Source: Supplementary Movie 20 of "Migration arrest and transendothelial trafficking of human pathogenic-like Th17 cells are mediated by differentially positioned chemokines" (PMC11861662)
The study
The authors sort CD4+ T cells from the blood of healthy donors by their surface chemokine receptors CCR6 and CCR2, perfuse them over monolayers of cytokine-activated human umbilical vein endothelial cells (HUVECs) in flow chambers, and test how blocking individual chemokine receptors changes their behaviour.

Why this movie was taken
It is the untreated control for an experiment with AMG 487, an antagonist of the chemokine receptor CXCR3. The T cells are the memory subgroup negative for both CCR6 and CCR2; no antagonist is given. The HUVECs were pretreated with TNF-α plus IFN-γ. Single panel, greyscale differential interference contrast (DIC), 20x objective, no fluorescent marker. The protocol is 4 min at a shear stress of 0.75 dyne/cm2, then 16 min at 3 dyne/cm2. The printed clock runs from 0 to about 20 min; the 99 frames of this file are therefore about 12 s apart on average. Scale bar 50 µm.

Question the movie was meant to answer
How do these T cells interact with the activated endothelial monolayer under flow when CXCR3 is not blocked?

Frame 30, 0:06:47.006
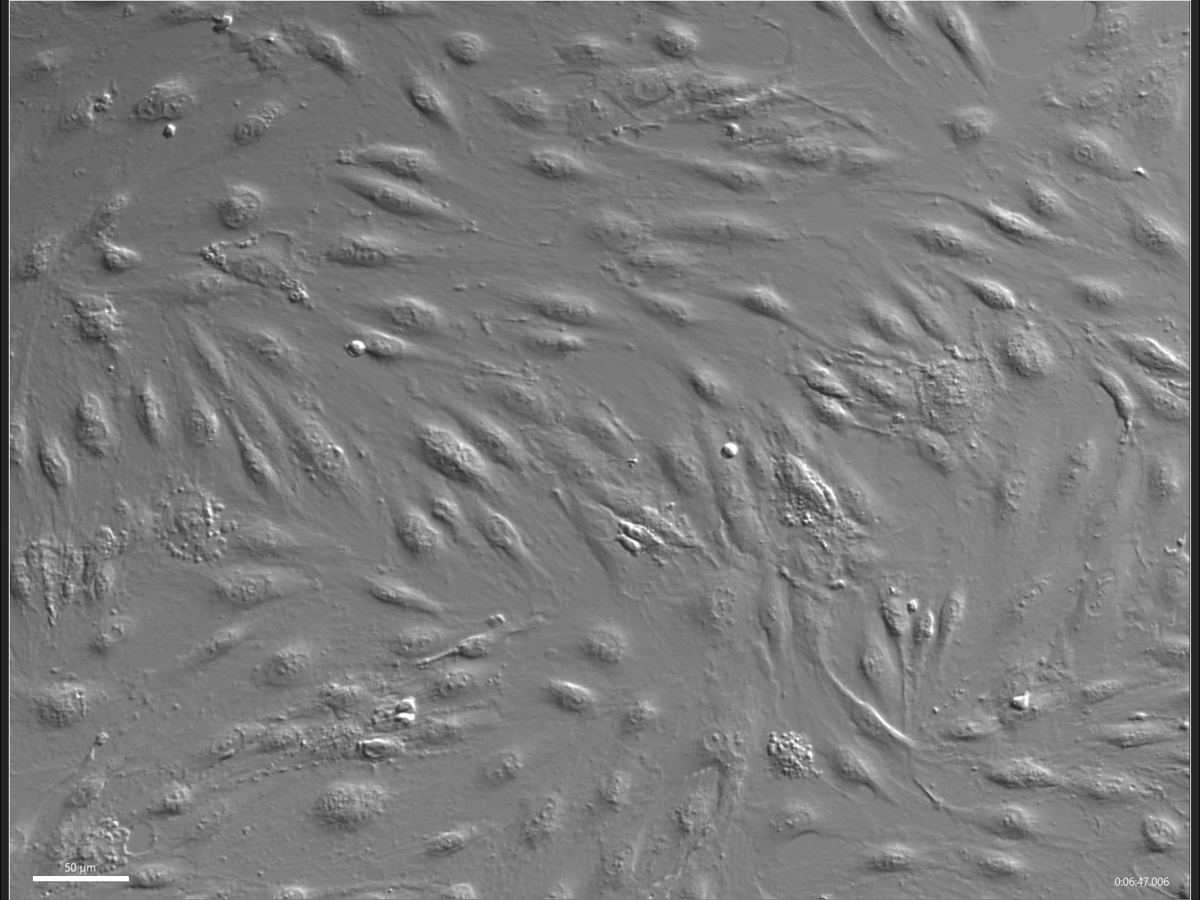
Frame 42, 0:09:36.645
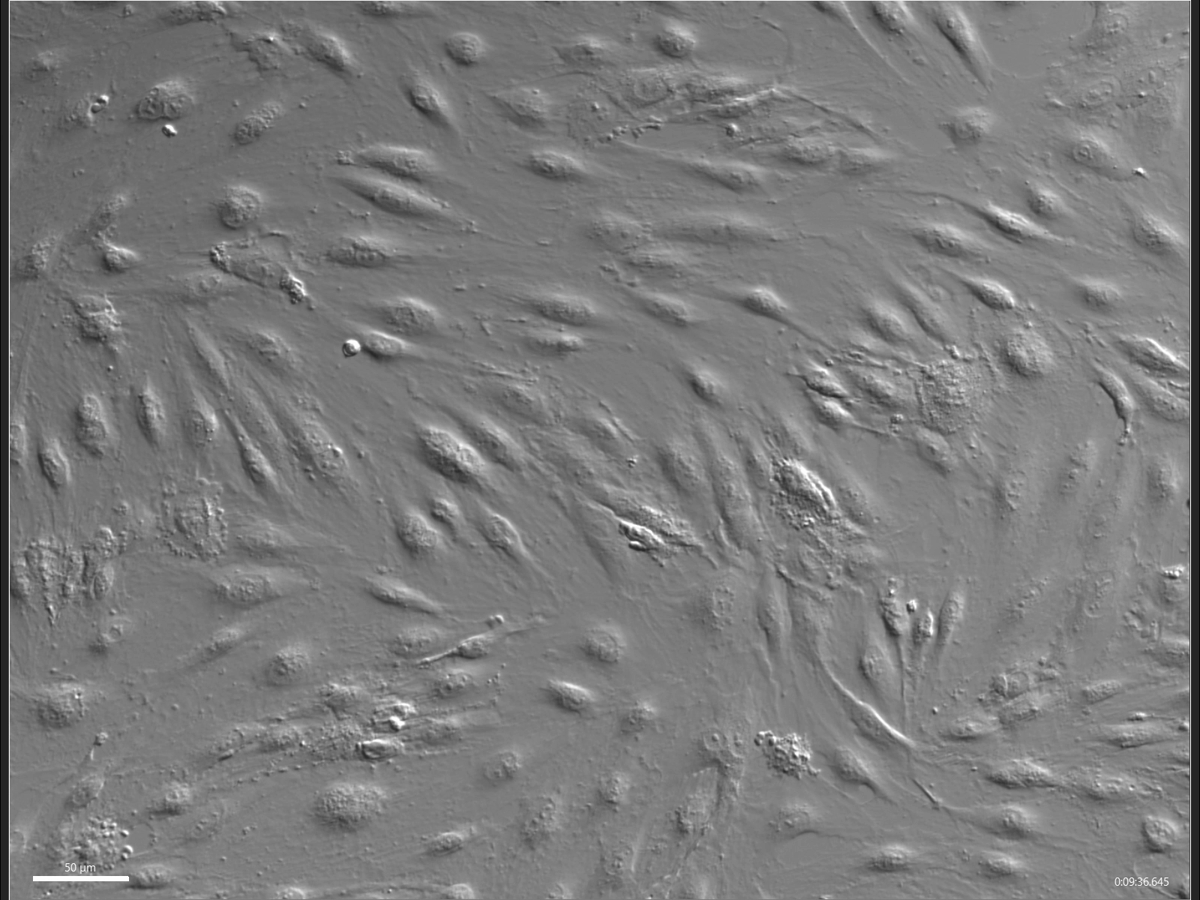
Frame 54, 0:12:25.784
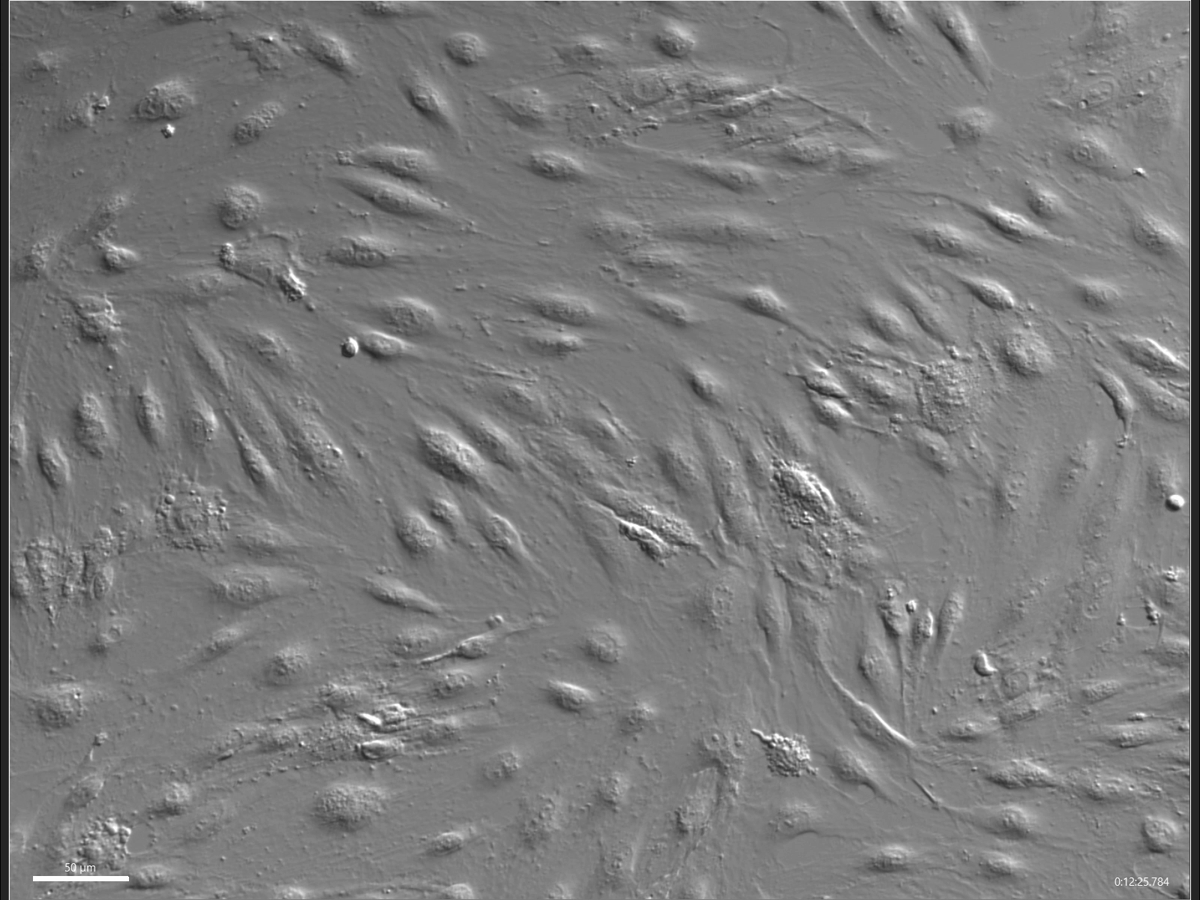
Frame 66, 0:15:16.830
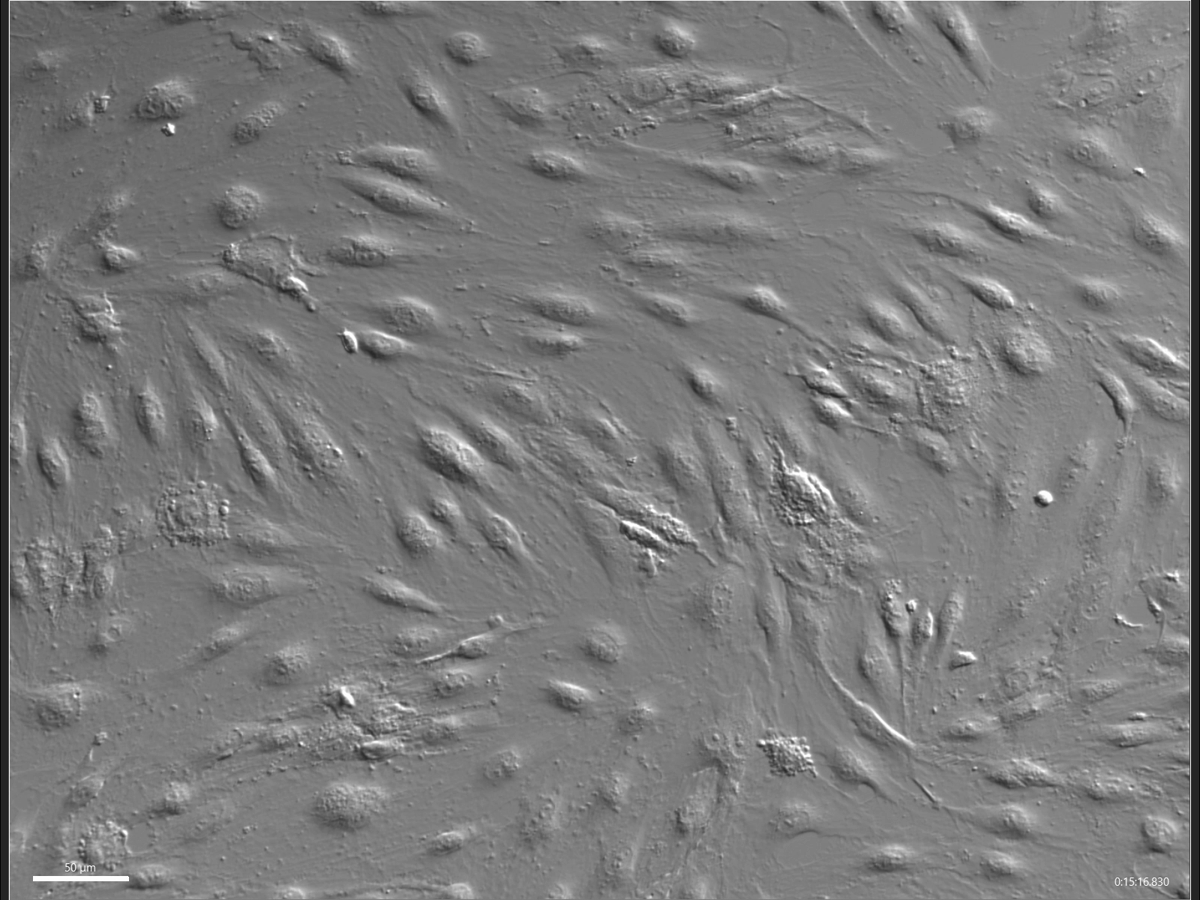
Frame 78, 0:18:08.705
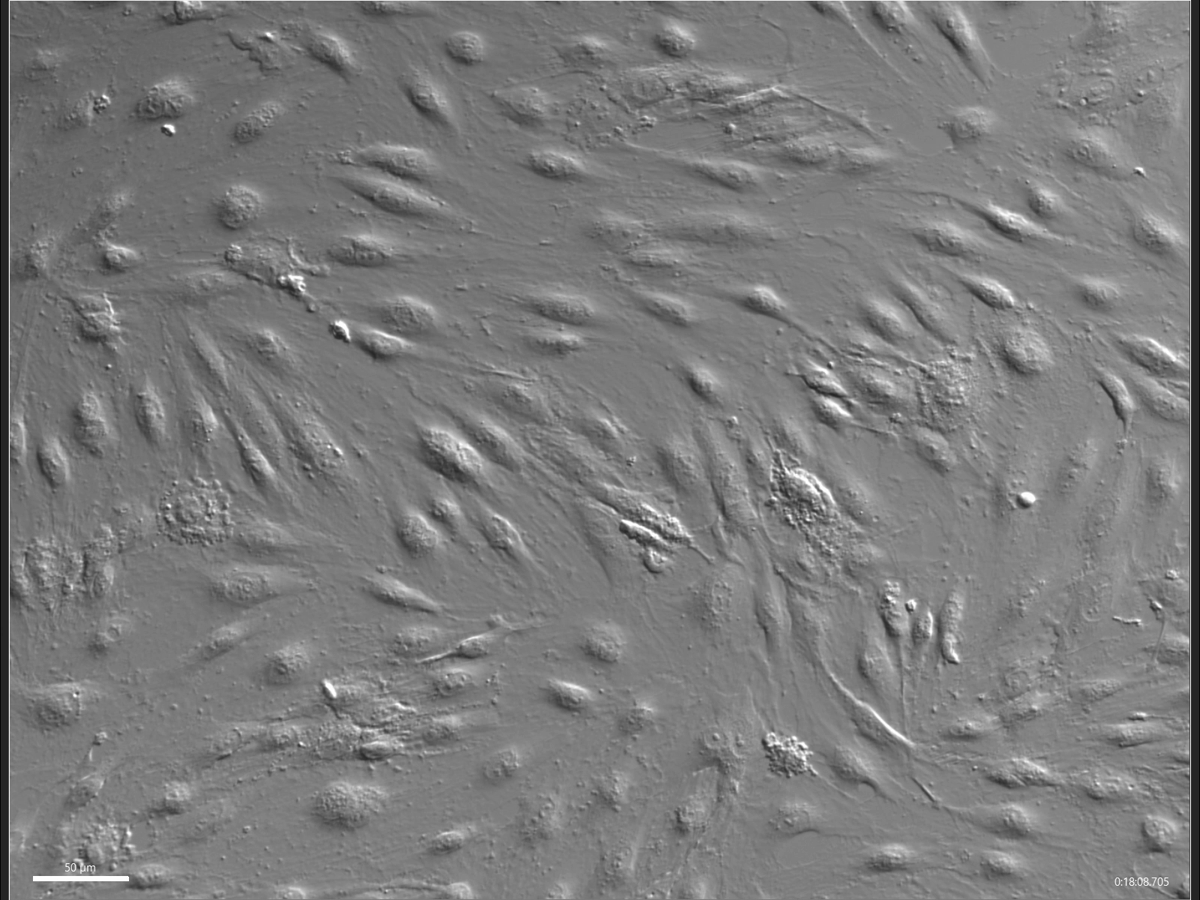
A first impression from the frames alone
One T cell flattens, regains relief, relocates and then loses relief again at another HUVEC edge. Seen: the same apparent cell loses its bright profile (33-42), regains it (44-50), advances roughly 30 µm downstream, elongates along an upright HUVEC (72-80) and dims stepwise (80-91). Inference: it may probe one site, withdraw and try again at a cell border, which would be aborted followed by renewed diapedesis. Repeated spreading on the luminal surface is the main alternative. It shows that a single time-point DIC score could count one cell as crossed, then not crossed.

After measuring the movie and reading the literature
A T cell flattens, reappears, then begins fading
One human T cell on a blood-vessel-cell layer loses its bright raised outline for about two minutes, regains it, crawls about 35 micrometres and starts to fade again beside another vessel cell as the recording ends, but the movie cannot show whether it ever went underneath.

What could not be tested comes first: nothing here shows which side of the endothelium this cell is on, and no verified crossing was available for comparison. The claim covers one cell.

The movie shows CCR6-CCR2- memory CD4+ T cells on TNF-alpha plus IFN-gamma treated HUVECs. The flagged cell is one continuous object, tracked from frame 21 to 88. At frames 32-36 its bright body shrinks while a dim granular area grows at its left. Bright pixels fall from 95 to 9, recover to 30 at frame 38, reach 1 at 40-41, then climb to 79 by 53. Low relief lasts about 2.3 minutes. A second T cell and debris stay constant meanwhile, and drift and focus are steady, so the change belongs to the cell.

It then crawls about 34 um leftward, probably downstream, to an upright spindle HUVEC. Its bright pixels fall from 78 to 25 between frames 80 and 87, but dark pixels rise, the summed difference falls only about 15%, and local SD does not fall. The second loss is therefore partial. Frames 86-99 cover at most about two seconds, so nothing follows it.

Two readings remain close. A published protocol for human cytotoxic T cells on inflamed HUVEC describes flattened cells that darken and turn bright again, calls them false-positive transmigration, names inhomogeneous contrast as their mark, and says crossed cells do not resurface. Granular texture and partial recovery fit this: I give it about 55%. Entry under an edge followed by withdrawal gets about 40%: the shapes at 32-36 and 43-48 resemble passage through an opening, and the footprint does not clearly enlarge on dimming in one measure, though it does in another.

By the paper's own sign, stepwise darkening, this cell could look crossed at frame 40 and uncrossed at frame 50. Fig. 5b plots about zero transmigration for this subgroup; how this cell was scored is unknown. The passages and figures read do not report reversals.

Four other movies gave no clear repeat. The screen flagged return of brightness in 6 of 28 dimming tracks over five movies, but by eye only this cell is clear; one AMG 487 cell is ambiguous because of a focus dip, and one flagged main-movie object was not examined. The pertussis toxin movie gave only eight tracks.

The event is real, but its scoring pitfall is already in print. What is left is one CD4+ cell in DIC with an unfinished second dimming.

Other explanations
1) Partial or complete entry under an endothelial edge, then withdrawal (aborted or reverse diapedesis): about 40%. For: stepwise darkening, the paper's TEM criterion; two-part shapes at 32-36 and 43-48; no clear enlargement in a check. Against: granular texture, partial recovery at 38, and the protocol's statement that crossed cells do not resurface. Test needed: depth-resolved imaging with a junction marker; not possible here.
2) A different cell emerges: about 2%. Against: unbroken track.
3) Focus, drift or display artefact: about 2%. Against: control T cell and debris constant.
4) Second episode: entry beside the spindle HUVEC, or flattening and overlap with it: undecidable. Bright pixels fall but dark pixels and SD do not, and recording stops.

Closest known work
PMC9254146 (opened), nearest: human cytotoxic T cells on inflamed HUVEC under flow. Flattened cells 'turn dark but turn bright again later in their path'; shown as a false-positive TEM video; advises following each cell over the whole course; says crossed cells do not resurface. Same: dark then bright on HUVEC under flow, and the scoring caveat. Differs: CD8 CTL, phase contrast (it advises against DIC). Left as new: one CD4+ CCR6-CCR2- memory cell in DIC, with a partial second dimming at another HUVEC.
PMC5869018 (opened): same DIC darkening criterion, under-monolayer migration of CCR2+ MAIT cells checked by confocal; passages returned describe no reversal.
PMC6527389 (opened): CD4+ T cells crawl on HUVEC before crossing; tracking stops at the phase change.
PMC8121105 (opened): T cells probe brain endothelium with protrusions before diapedesis; far smaller scale.
PMC4504024 (abstract only): neutrophil reverse transendothelial migration in vivo; different cell.

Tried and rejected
Drift, sharpness and duplicate-frame checks: artefact rejected for the first loss; frames 86-99 found to be near-duplicates. The first automatic screen returned nothing. A lighter screen recovered this cell as positive control (dim 39, bright 47) and flagged a second main-movie object at (892,589), which was not viewed at high zoom and so is neither confirmed nor excluded. Hits in other movies viewed in a check: Movie 21 (1121,377) partly held; Movie 21 (734,110) dimmed without a clear return; the Movie 17 and 19 hits showed no resolvable T cell returning in the crops. Two supposed crossers in Movie 19 and one in the main movie were HUVECs or passing cells, so no verified crossing was available as a comparison. Upper-left T cell stays raised; of the lower-left pair one flattens, with no clear return seen. Pertussis toxin movie: 0 dims in 8 tracks, too few to be a negative control. No tool calls remained for further tests.

